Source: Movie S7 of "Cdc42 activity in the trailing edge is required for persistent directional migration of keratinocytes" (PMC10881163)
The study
The authors use live-cell activity sensors to ask where and when Rho GTPases are active in migrating normal human epidermal keratinocytes (NHEK), and how Cdc42 relates to actin and myosin dynamics and to migration. Cells are on fibronectin-coated glass and stimulated with EGF before imaging.

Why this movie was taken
It tests whether actin dynamics feed back on Cdc42 activity. Cells express the Cdc42 activity sensor mCherry-WASP-GBD, which binds active Cdc42; it is imaged by TIRF, so signal comes from close to the glass. Intensity is shown in false colour (apparently black/purple low, through orange, to yellow/white high; no colour key is given). Left panel: a cell given vehicle (DMSO). Right panel: a cell given latrunculin A (10 µM), which inhibits actin polymerization. Both are added on the stage at t = 0. The printed clock (min:sec) runs from -06:00 to 06:40, one frame every 20 s. The caption mentions a 10 µm scale bar, but none is evident in the two frames seen. Migration direction is not marked.

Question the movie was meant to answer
Does acute disruption of actin affect the level or distribution of the Cdc42 sensor signal, compared with vehicle?

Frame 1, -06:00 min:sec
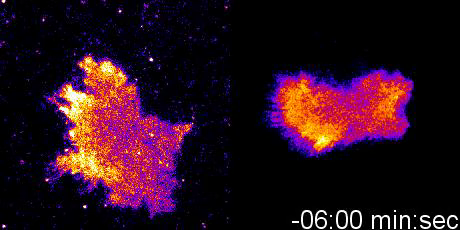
Each keratinocyte is spread on fibronectin and EGF-stimulated, and its Cdc42 works as a membrane switch: GEFs load it with GTP, GAPs turn it off. In other cells, active Cdc42 drives actin assembly through N-WASP–Arp2/3 and formins, and influences myosin through kinases such as MRCK. The sensor's WASP domain binds GTP-Cdc42, so it should gather from the cytosol onto membrane where Cdc42 is active. The experiment asks about the reverse direction. Actin could sustain Cdc42 activity, for example by holding GEFs or supporting protrusion, or restrain it by bringing in GAPs. Latrunculin A sequesters actin monomers, so filaments that turn over quickly should be lost soonest.

Six minutes before either addition, both cells already have uneven sensor signal. The vehicle cell looks polarized: the signal concentrates in the lobes and short projections along one side and falls toward the opposite margin. Active Cdc42 is often pictured at the front, but other keratinocytes in this study carry this sensor most strongly at the trailing edge, and the projections could be retraction fibres, so one frame cannot say which end leads. The cell due for latrunculin has raised signal toward both ends, a lower waist between them, and one strong patch near the edge of the broader end, so its polarity is less clear. Closer membrane–glass contact or local thickness could also raise TIRF signal, so each cell is best compared with its own baseline.

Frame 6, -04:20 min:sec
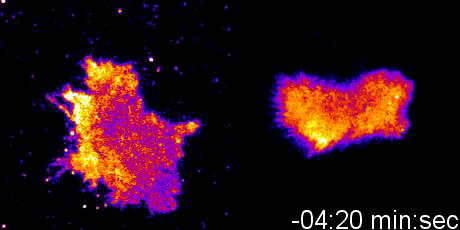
Before any addition, the vehicle cell is migrating with its strongest Cdc42 sensor signal at the rear. The lobes on the sensor-rich side draw inward, thin strands remain outside the edge, and the strongest signal settles into a band along the withdrawing margin, while the opposite flank advances. The strands look like retraction fibres, membrane still held to fibronectin as the cell body retreats. Cdc42 there could be promoting contraction, perhaps through MRCK, a Cdc42-binding kinase linked to myosin light chain phosphorylation (PMC3940853), but membrane gathering as the edge retracts could also raise TIRF signal. At the front, one pointed projection lengthens slightly and gains signal, so the sensor is not confined to the withdrawing edge.

The other cell barely changes outline and keeps its strong patch, while its signal rises gradually across the body and into the waist. Cdc42 activity may be increasing, or the membrane may be settling closer to the glass. Since latrunculin is not yet present, any later rise must be judged against this upward drift.

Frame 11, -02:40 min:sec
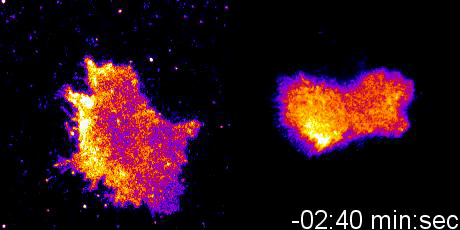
The vehicle cell keeps translocating while it redistributes Cdc42 activity along its rear. The upper and lower lobes withdraw about as fast as before, and the front flank moves on. The sensor intensifies in the upper part of the band until about -03:20, then eases there as the band becomes more continuous toward its lower end. The outer strands thin and shorten. The middle of the margin barely moves while its signal rises and eases, so membrane piling up during retraction is a less complete explanation there; local GEF activation and GAP-driven shutoff over tens of seconds would fit, though changing glass contact could too. The front projection broadens at its tip and gains signal until about -03:00, then dims at -02:40, too briefly to show that its Cdc42 has switched off.

The other cell becomes more asymmetric: the sensor strengthens around its existing patch and weakens slightly at the opposite end, while the margin outside the patch withdraws a little. The body-wide rise I described has therefore not continued. Positive feedback or competition for shared activators could produce this, but so could uneven adhesion. Its pre-drug baseline is a shifting pattern, not a steady upward drift.

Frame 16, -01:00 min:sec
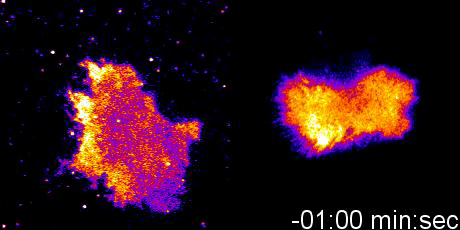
Still before any addition, the vehicle cell keeps Cdc42 active along its rear while the strongest activity shifts within it. The sensor strengthens in the lower part of the band by about -02:00, fades there by -01:20, and stays strong around the upper lobe. The two lobes now hardly move and only the margin between them withdraws, so this again suggests local switching by GEFs and GAPs, although contact changes remain possible. The front flank still advances slowly, and its projection becomes broader and squarer with moderate signal, perhaps because branched actin is widening its tip.

In the other cell, the sensor rises across both ends, mostly by about -02:00, and then roughly levels off. The strong patch persists and extends along the nearby edge toward the waist. The opposite end more than regains its lost signal and its margin edges outward. Together with the earlier withdrawal beside the patch, this suggests slow migration toward the narrower end, with the strongest Cdc42 signal at the rear, as in the vehicle cell. More active Cdc42 or closer membrane contact could explain the renewed rise, and latrunculin cannot.

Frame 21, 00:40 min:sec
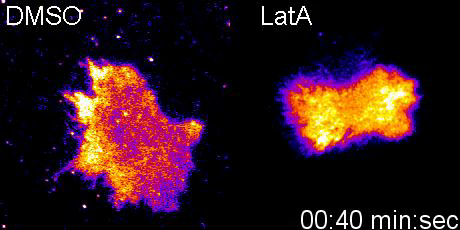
The keratinocyte given latrunculin raises its Cdc42 sensor signal in the waist and narrower end within 40 s of addition. Its signal had eased across the body and waist by 00:00, so the upward drift had reversed and does not simply explain this rise. Recovery begins by 00:20. By 00:40 the waist has filled in and the narrower end has its own strong patch, brighter than at any earlier time, while the broader end stays about level. The activity is therefore less one-sided, yet the outline hardly changes. If latrunculin is already depleting fast-turnover filaments, this would fit actin normally restraining Cdc42; in neutrophil-like cells, latrunculin A enlarges receptor-driven Cdc42 responses (PMC8595684). But one frame is thin evidence, and a haze outside the waist grows at the same moment, so a focus or illumination disturbance on addition, or closer membrane–glass contact, could contribute.

The vehicle cell flares briefly on its front flank at -00:20, before addition, and loses that patch by 00:00, so its activity is not locked to the rear. After addition it keeps its sensor-rich rear and advancing front without comparable redistribution, which argues against a general response to solvent.

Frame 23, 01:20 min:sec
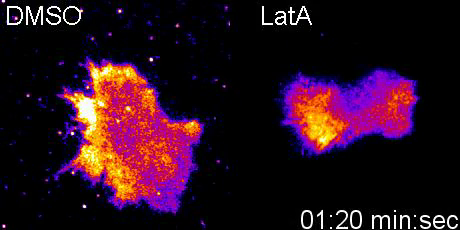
The latrunculin-treated keratinocyte abruptly loses sensor signal over most of its basal membrane. The total falls to about half its 00:40 level and well below its level at addition. Much of this occurs by 01:00, then the waist and narrower end weaken further while the original patch, which also dims at first, stops falling and broadens slightly. Asymmetry therefore returns, with little change in outline. If this is lost Cdc42 activity, actin may normally help sustain it, perhaps by keeping GEFs at the membrane, while the surviving patch could rest on actin-independent feedback or longer-lived filaments. In fission yeast, latrunculin A also disperses an active-Cdc42 reporter from the cell tips, but through a stress kinase and not simply through filament loss (PMC5106388). Membrane lifting from the glass as cortical support weakens could also produce the fall. The haze outside the waist vanishes with the earlier rise, so a focus or illumination change may have exaggerated both.

The vehicle cell keeps its active rear and extends strong signal around its upper lobe and along its lower band. Solvent has not caused a comparable loss.

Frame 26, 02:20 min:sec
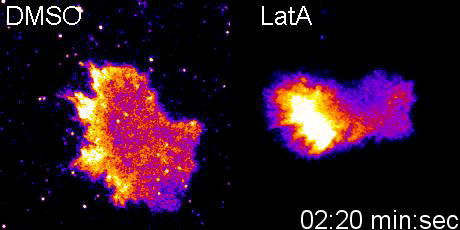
The latrunculin-treated keratinocyte now gathers its Cdc42 sensor strongly at the broader end, its former rear. The patch that survived the earlier fall brightens from 01:40 and spreads inward from near the edge, filling much of that end by 02:20, where saturation may hide further increase. The narrower end dims further and the waist regains only a little, so a uniform focus or illumination change cannot explain it. My suggestion that actin sustains Cdc42 does not fit this end. Losing filaments may instead remove a brake, such as actin-dependent GAP delivery, while positive feedback draws limited GEFs or the sensor into one dominant domain.

The same end's margin reverses and spreads outward, recovering in one minute more ground than it gave up in the six minutes before addition. With polymerization inhibited, this is probably a softened or less contractile cortex letting the cell settle onto the glass, which would itself raise TIRF signal; without a membrane marker, the two cannot be separated.

The vehicle cell keeps its active rear, strengthening its lower lobe as a nearby strand shortens, with no comparable concentration.

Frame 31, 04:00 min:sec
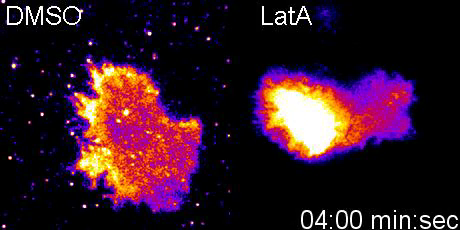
The latrunculin-treated keratinocyte expands its sensor-rich domain through the broader end, quickly until about 03:20 and then more slowly. Its centre is saturated, so spreading is more informative than brightness. By 02:40 the cell's total displayed signal passes its level at addition, and it continues to rise even though saturation hides part of the gain. The narrower end holds its weak signal, perhaps recovering slightly, instead of dimming as the domain grows. Both points weaken simple competition for a fixed pool already on the membrane and better fit local loss of an actin-dependent brake on Cdc42, perhaps with GEF-driven positive feedback. The same end's margin continues to spread, more slowly than before, so a softened cortex settling onto the glass remains a real alternative.

The vehicle cell keeps Cdc42 active along its rear, with the upper lobes easing and the lower lobe becoming broader and more diffuse, while the front flank advances. A strand at that lobe brightens and appears longer by 03:00, along the track where a strand lay earlier, and is gone by 04:00. It could be a retraction fibre regaining signal or a filopodium-like extension; the sensor alone cannot say which.

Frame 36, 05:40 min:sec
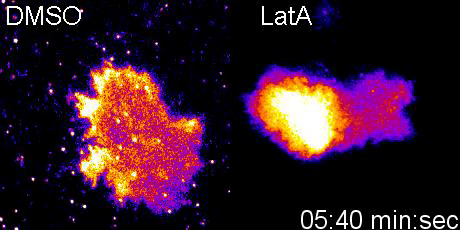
The latrunculin-treated keratinocyte shifts its sensor-rich domain outward without enlarging its core. Signal fills the outer part of the broader end as the margin goes on bulging, while the saturated core shrinks by about a quarter and total signal stays roughly level. Meanwhile the waist loses signal, much of it by 04:40, and the narrower end remains weak and nearly steady. This now looks like redistribution within a domain that has stopped growing, although competition for GEFs or sensor, or membrane lifting from the glass near the waist, could contribute. The serrated, streaky border of the domain becomes smoother, perhaps as remaining actin bundles disassemble. With polymerization blocked, internal pressure against a weakened cortex probably drives the bulge, so increased Cdc42 activity and closer glass contact remain entangled.

The vehicle cell keeps its rear activity in discrete marginal lobes: the lower one dims by 05:00 and then recovers, the middle one strengthens by 05:20, and the front projection brightens at its tip. Local switching thus continues without collapsing into one domain, and the front still advances.

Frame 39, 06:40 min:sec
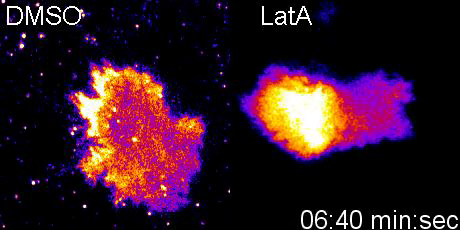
The latrunculin-treated keratinocyte has reached a near-plateau, keeping one dominant Cdc42 sensor domain in its former rear. The saturated core changes shape, fluctuates and ends more compact, while total signal holds roughly steady. The outermost tip still creeps forward a little but carries only weak signal, so spreading onto the glass does not by itself bring strong sensor signal, although closer contact could still brighten the core. The narrower end stays weak and its margin draws in slightly, so the end that led before latrunculin now shows neither strong Cdc42 signal nor protrusion. Overall, this cell fits actin normally limiting and distributing Cdc42 activity, perhaps through GAP delivery, but one cell without a membrane marker cannot prove it.

The vehicle cell keeps switching Cdc42 locally: its middle rear lobe eases by 06:00, then strengthens by 06:40 and spreads along the margin toward the upper lobes, while the lower lobe and the interior dim. Its front flank goes on advancing. With its actin intact, activity thus stays mainly in a narrow, changing band at the rear edge, probably through local GEF–GAP cycling.

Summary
In these keratinocytes, GEFs and GAPs probably switch Cdc42 on and off locally at the membrane. The vehicle cell migrates throughout: its sensor-rich margin withdraws, mostly by about -02:40 and then more slowly, while the opposite side advances until 06:40. The active margin is therefore the cell's rear, and signal shifts within it over tens of seconds. Vehicle leaves this pattern in place.

The other cell starts with a strong patch at its broader end and a fluctuating baseline, and before addition it moves slightly toward its narrower end, so its patch also lies at the rear. After latrunculin at 0:00, its signal rises briefly in the waist and narrower end by 00:40, falls over most of the cell by 01:20, then builds from the surviving patch from 01:40 into a large domain, saturated in the display. The domain expands until about 04:00, shifts outward by 05:40 and ends more compact. The narrower end stays weak, while the broader end's margin reverses and bulges outward. Actin loss could remove a local brake on Cdc42, but closer glass contact could also contribute.

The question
Yes for this cell's sensor signal, with limits on what that means. After latrunculin both level and distribution change. By 01:20 the total displayed signal has fallen to about 60% of its 00:00 level; by 06:40 it is about 30% above it, assuming a linear display and despite saturation that hides part of the gain. The vehicle cell's total changes by only about 5%. The broader end finishes far above its -06:00 and -02:40 levels and the narrower end below them, while the waist ends close to its -06:00 level, though below its level at addition. Intact actin therefore seems to limit the signal at the former rear, consistent with negative feedback there, but the rise is not uniform. In neutrophil-like cells, latrunculin A likewise enlarges Cdc42 responses (PMC8595684). Each condition has one cell with a different starting shape, and no membrane marker separates Cdc42 activity from glass contact. The responsible GEFs or GAPs are not shown.

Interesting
1. The vehicle cell's strongest signal sits on its withdrawing side while the opposite side advances. Other keratinocytes in the study show the same rear signal, and it is reduced after Cdc42 depletion, so closer glass contact alone is unlikely to explain it. Cdc42 may support rear contraction, perhaps through MRCK and myosin. Fairly sure of the association, unsure of the cause. Track migrating cells with the sensor and a myosin marker, then inhibit Cdc42 locally at the rear.

2. The treated cell's sensor-rich end withdraws slowly before addition, then from 01:40 spreads outward, regaining the lost ground by 02:20, and is still bulging at 06:40. Latrunculin may release contraction and let pressure push out a weakened cortex, despite a strong Cdc42 signal. Fairly sure of the reversal, less of the mechanism. Image actin, myosin and a membrane marker, and compare myosin inhibition.

3. The signal falls before it concentrates, and the late core lies inside a weakly labelled rim. Actin may have separate roles in sustaining Cdc42 activity and keeping it at the edge, or the early loss may be a stress response, as in fission yeast given latrunculin A (PMC5106388). Low confidence, because a focus disturbance could explain the early changes. Repeat with focus lock, a non-binding sensor, unsaturated imaging and latrunculin washout.

